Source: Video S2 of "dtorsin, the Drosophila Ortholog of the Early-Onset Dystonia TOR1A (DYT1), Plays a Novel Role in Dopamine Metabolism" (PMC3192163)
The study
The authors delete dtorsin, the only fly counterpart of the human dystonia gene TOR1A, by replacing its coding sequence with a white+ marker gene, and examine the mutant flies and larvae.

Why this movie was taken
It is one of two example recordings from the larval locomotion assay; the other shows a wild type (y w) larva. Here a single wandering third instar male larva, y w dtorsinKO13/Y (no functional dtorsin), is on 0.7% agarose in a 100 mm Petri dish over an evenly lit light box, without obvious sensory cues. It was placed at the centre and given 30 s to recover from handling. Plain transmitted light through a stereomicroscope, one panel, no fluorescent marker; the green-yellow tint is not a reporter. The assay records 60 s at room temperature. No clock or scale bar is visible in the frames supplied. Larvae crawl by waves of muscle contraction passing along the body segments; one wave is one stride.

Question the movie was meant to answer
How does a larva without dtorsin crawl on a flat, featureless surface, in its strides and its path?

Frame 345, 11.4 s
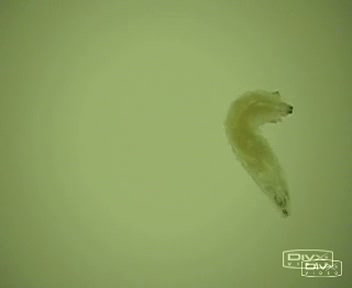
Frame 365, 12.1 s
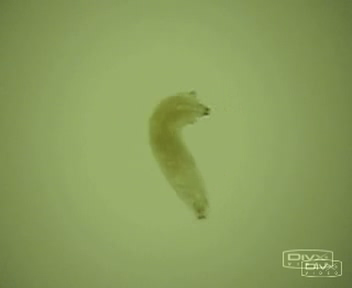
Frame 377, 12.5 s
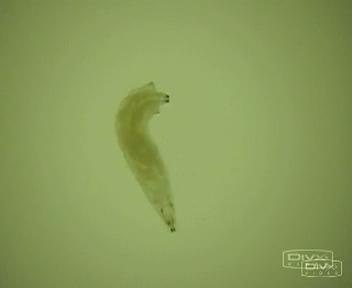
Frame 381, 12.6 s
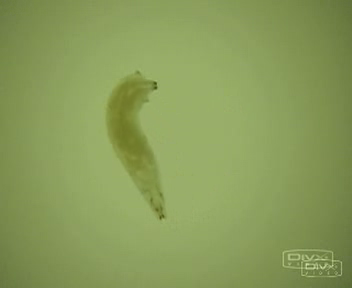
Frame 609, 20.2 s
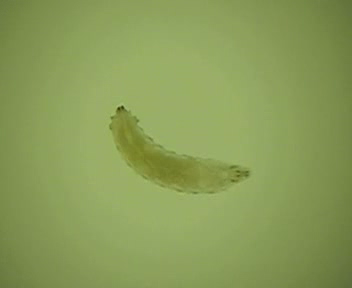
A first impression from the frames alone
Large turns recur almost regularly, about every 9 s. Taking onset as the moment when the front draws in or first bends sharply, the notes give about 7.4, 16.2, 25.8, 34.1, 44.3 and 53.2 s. The intervals are therefore about 8 to 10 s, much less variable than expected if turns began at random. A long turn is followed by a short run and a short turn by a longer run (first turn about 8 s, then about 1 s before the next; second turn about 4 s, then about 6 s), so onset seems more regular than either part. This could mean that a slow process in the brain or nerve cord periodically interrupts crawling without dtorsin, and not just a raised chance of turning. Only five intervals exist, onsets were chosen by eye, and the long turns themselves forbid short intervals.

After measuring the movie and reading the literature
Mutant larva makes large turns roughly every nine seconds
In one 60-second film, a fly larva lacking the torsin gene starts its six biggest turns 8 to 10 seconds apart, more evenly than simple chance models usually give, but five intervals from one animal, with two smaller sweeps that break the pattern, cannot show whether an internal clock is at work.

No second mutant film, rescue or undisturbed recording exists here, so neither the cause of the spacing nor its link to dtorsin can be tested. What follows concerns one larva.

This larva alternates short runs with deep body folds. Its six large turns begin near 7.3, 16.2, 25.9, 34.1, 44.3 and 53.2 s; all five intervals lie between 8.2 and 10.2 s, coefficient of variation 0.085. Bend thresholds from 55 to 90 degrees pick the same six. They are a size class: about 91-98 degrees or more, against 58 or less in two smaller sweeps. Turn 5 was sized by eye.

Two of eight sweeps break the pattern, at 3-5 s and at 23.6 s. Counting them raises the variation to 0.40, and the chosen six are the most regular of 28 possible subsets. Evenness therefore belongs to the large turns only, or was partly made by the choice.

Long turns forbid short intervals, as the reader feared. With measured turn durations, both smaller sweeps present and the choice of cut-off allowed for, random models match the evenness in 0.7-1.3% of runs; if recovery lasts 6-7 s, in 2-12%. The bend trace's 9 s peak is marginal, 4.7%. The trade-off between turn and run length (r about -0.8) is forced by even intervals, and the quoted example fails: turns 1 and 2 last 6.0 and 6.4 s, with runs of 2.9 and 3.3 s.

Outside pacing is a partial worry. The view jumped 0.3-0.5 s before turn 5, and turns 4 and 6 began at the field edge. Yet the first four onsets, before the jump, are as even (0.084, p 0.04). The wild type, moved more often, never bends beyond 35 degrees, so it has no large turns to time.

The source reports frequent stopping and turning. Its locomotion figures (2, 3, 4, 5, 8, S5) show stride counts and paths, no turn timing. The nearest idea is an intermittent pause that sets crawl-turn transitions (PMC4446794); head oscillation cycles in 3.3 s (PMC5117870); turn initiation is modelled as Poisson (PMC4466338). I found no report of evenly spaced large turns.

My judgement: frequent pause-turns with a long recovery, 45%; small-sample luck, 25%; a slow internal process, 22%; outside pacing, 8%. Five intervals cannot choose between them.

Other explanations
1. Slow intrinsic process timing large turns (reader), about 22%. For: 5 of 5 intervals 8.2-10.2 s, CV 0.085; turns go to either side; measured-duration nulls p about 0.01. Against: 2 of 8 sweeps fall off the beat; autocorrelation marginal; one animal. Hard to separate from a rising chance after each onset.
2. Chance in a small sample plus choice of events, about 25%. For: five intervals; the subset is 1 in 28; p 0.02-0.12 at dead times of 6-7 s; many features of the film were searched. Against: p 0.007-0.013 with measured durations and selection allowed for, 0.002 with a short dead time.
3. Outside pacing by view shifts or the dim field edge, about 8%. For: turn 5 follows a jump by 0.3-0.5 s; turns 4 and 6 start at the field edge: 3 of 6 touched. Against: shifts ending at 4.6 and 12.7 s are followed by turns only about 2.7 and 3.5 s later; shifts at about 7.0 and 25.9 s differ between tail and whole body, so look like the larva's own movement, though a small dish movement is not excluded; the wild type is moved more often with no large turn; first four onsets, before the jump, are as regular.

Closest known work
Nearest: PMC4446794 (opened): exploration needs crawls, turns and an intermittent, 'periodic' pause that sets the crawl-turn transition. Same: an internal switch interrupting crawling. Differs: first instars and robo mutants; passages read give rates, not interval regularity. Left as possibly new: near-even onset spacing of large turns only, in 1 dtorsin larva.
PMC3192163 (source, opened): frequent turning, no timing.
PMC5117870 (opened): continuous lateral oscillation, one left and one right turn per 3.3 s; all sweeps, about three times faster.
PMC4466338 (opened): turn initiation modelled as Poisson with a stimulus-driven rate.
PMC6636753 (opened): mechanical model, exponential run lengths at a 20-degree threshold.
PMC3156121 (opened): 2.6-3.8 turns/min in second instars under temperature ramps; here six large turns in 60 s, not like for like.
PMC9018013 (opened): anterior CNS generates asymmetric (headsweep-like) bursts.
PMC4914969 (opened): reorientation frequency differs among strains.
PMC4434810 (opened): dtorsin follow-up; stride frequency in passages read.
PMC10586805 (abstract only): vibration evokes pause, turn or reversal.

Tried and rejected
Repeated frames: none (minimum frame difference 0.46). Dish nudges starting every turn: not supported; only 43.8 s is a clear jump just before a turn. First shift tracker returned nothing, replaced in a check. Midline fails in tight U postures and swaps head and tail around 45 s; values there set by hand, so turn 5's size and duration rest on eye. The earlier selection test used too short a dead time and was replaced by a check. Searches found no report of regular large-turn intervals; open-access abstracts only.

